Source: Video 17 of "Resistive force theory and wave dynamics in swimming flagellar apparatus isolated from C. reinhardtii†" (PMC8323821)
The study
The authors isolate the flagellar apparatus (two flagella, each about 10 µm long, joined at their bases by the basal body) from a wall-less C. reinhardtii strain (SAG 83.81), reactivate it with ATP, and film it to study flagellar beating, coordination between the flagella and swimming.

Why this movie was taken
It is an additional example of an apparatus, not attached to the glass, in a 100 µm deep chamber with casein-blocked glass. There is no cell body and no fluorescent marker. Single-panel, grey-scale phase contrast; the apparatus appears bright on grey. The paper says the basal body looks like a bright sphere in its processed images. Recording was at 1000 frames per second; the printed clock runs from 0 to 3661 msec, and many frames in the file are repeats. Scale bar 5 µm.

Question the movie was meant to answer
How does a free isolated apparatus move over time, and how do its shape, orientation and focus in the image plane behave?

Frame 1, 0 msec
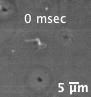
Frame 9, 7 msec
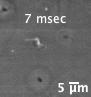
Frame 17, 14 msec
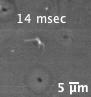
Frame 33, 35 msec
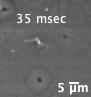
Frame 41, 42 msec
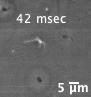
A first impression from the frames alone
The persistent bend coincides with a knob or small eyelet: a possible local axonemal defect that blocks bend propagation. What looked like one sharp corner at clock 0 separates by frames 210-315 into a fairly smooth flagellum with a knob beside it. At frames 3141-3246 the region looks forked or like a small eyelet. The outer roughly 6 µm looks smooth and unbranched. Local fraying, a buckled doublet bundle or an attached fragment could set the static curve and stop travelling bends. That would put the cause of inactivity in one place rather than in calcium state or dynein arrest along the whole flagellum. Overlap of two segments in projection could also create an eyelet, so this is a hypothesis.

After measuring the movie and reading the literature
Knob looks like a stub beside flagellum
In one isolated flagellar apparatus, a small knob near the base of the non-beating flagellum is real and turns with the structure, but seen from the other side it looks like a short stub beside a smooth flagellum, and nothing shows that it stopped the beat.

The tests that would decide this, a focal series and electron microscopy of the same apparatus, cannot be run on this movie, and everything below concerns one apparatus.

An isolated Chlamydomonas flagellar apparatus tumbles with one flagellum beating at about 36-39 Hz and the other carried as a stiff arc (angle jitter 2.7 against 8.2-8.5 degrees). The first reader saw a knob or eyelet near the base of the stiff flagellum and proposed a local defect that blocks bend propagation.

The knob is real. It is a separate maximum in 178 of 259 frames of the favourable views, 30-40 grey levels above background with noise of 1.7; in the other 81 it merges or is not resolved. In averages aligned on the passive flagellum it stands on one side only, in 24 of 24 bins over three tumbles. It is a body-fixed object.

That knob and bend coincide is not confirmed. When the apparatus has turned round, at 1023-1247 and 2521-2661, the object looks like a short knob-tipped stub rising from the basal body, and the passive flagellum runs beside it as a smooth curve. An intensity dip separates them in 18 of 22 close frames; four show none, and the measure favours dips. The corner at frame 1 and the eyelet at 3137-3249 are best read as overlap in projection.

The causal claim is unsupported and untested. Projected curvature has medians of 0.16-0.41 per µm, around the 0.27-0.285 of the paper's beating flagella and the 0.25 of reactivated axonemes. This is weak: one window of four is higher and the fit is two-dimensional. None of four other movies shows a persistent knob, but only two have a passive-looking flagellum. In s013 its flanks near the base are empty in 4 of 4 bins; in s010 glare could hide a knob, and my jitter test did not show that flagellum to be passive. So a knob is probably not required for low activity, though it could still matter here.

My reading, at about 0.7, is a short appendage at the base: retained root or connector material, of kinds known to attach to these basal bodies, or isolation debris. Identity and attachment are inferred; the first 1-1.5 µm is lost in glare.

The source paper reports inactive second flagella as frequent, without a cause or a knob in what I read. I viewed Fig. 1 only; Figs 2-8 and the images of Figs S1-S5 remain unopened. What is left as new is a small structural detail in one specimen.

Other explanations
1. Local axonemal defect (fray, buckled doublets) on the passive flagellum. For: passive side only; doublets peeling off inside the basal glare could look like a stub; curvature high in one window of four. Against: smooth continuous flagellum beside the stub; low-activity flagellum without a knob in s013. About 0.13 for a defect of any kind, about 0.05 that it causes the inactivity. Causal link untested, n = 1.
2. Projection overlap of one helical flagellum. For: 3D tumbling; the corner at frame 1 and the eyelet at 3137-3249 depend on view; knob unresolved in 81/259 frames. Against: off-line maximum in 178/259 frames, 24/24 one-sided bins, separate from the opposite side. About 0.1 for the knob; overlap probably makes the eyelet.
3. A third, very short flagellum or outgrown probasal body. For: rod-like and apparently rooted at the base. Against: no independent beating noticed, though this was not measured; no other specimen. About 0.05.
4. Noise, compression or halo. Against: 30-40 levels above a 1.7 noise, one-sided, recurs each tumble. About 0.02.

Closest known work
Nearest: PMC8323821 (opened, the source): reports the inactive second flagellum as common. Left as new: only that in this one apparatus a knob or stub about 2.7 µm from the basal body accompanies the inactive flagellum.
PMC4924999 (passages opened): reactivated Chlamydomonas axonemes have nearly constant static curvature of about 0.25 rad/µm; similar curve, but in beating single axonemes without an appendage.
PMC6070942 (passages opened): basal bodies carry root microtubules with striated fibres, probasal bodies and nucleus-basal body connectors; these are candidate identities, not a matching observation.
Searches for frayed or buckled axonemes near the base returned no matching case; abstracts only.

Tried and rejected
Gap measure: often hit its 3.1 µm limit, so only 1177-1247 and 2668-2738 are used; it selects the best direction. Angle jitter in s010 went against calling its second flagellum passive (10.2 against 11.7 degrees); rotation and a probable tracking slip (net turns 1704 and 1425 degrees) spoil that test, and 'passive' there rests on the kymograph and the sharp aligned average. First s013 average was tracked on debris and discarded; re-seeded in a check, sides 69-80 against background 77-80. The outer s013 flagellum swings in the averages, so it is low-activity or passively moved, not proved inactive. 2D curvature fits depend on view and spread widely. The knob detector of a check was not run on the other movies. A rigid 3D reconstruction and an independent-beating test of the stub were not done.

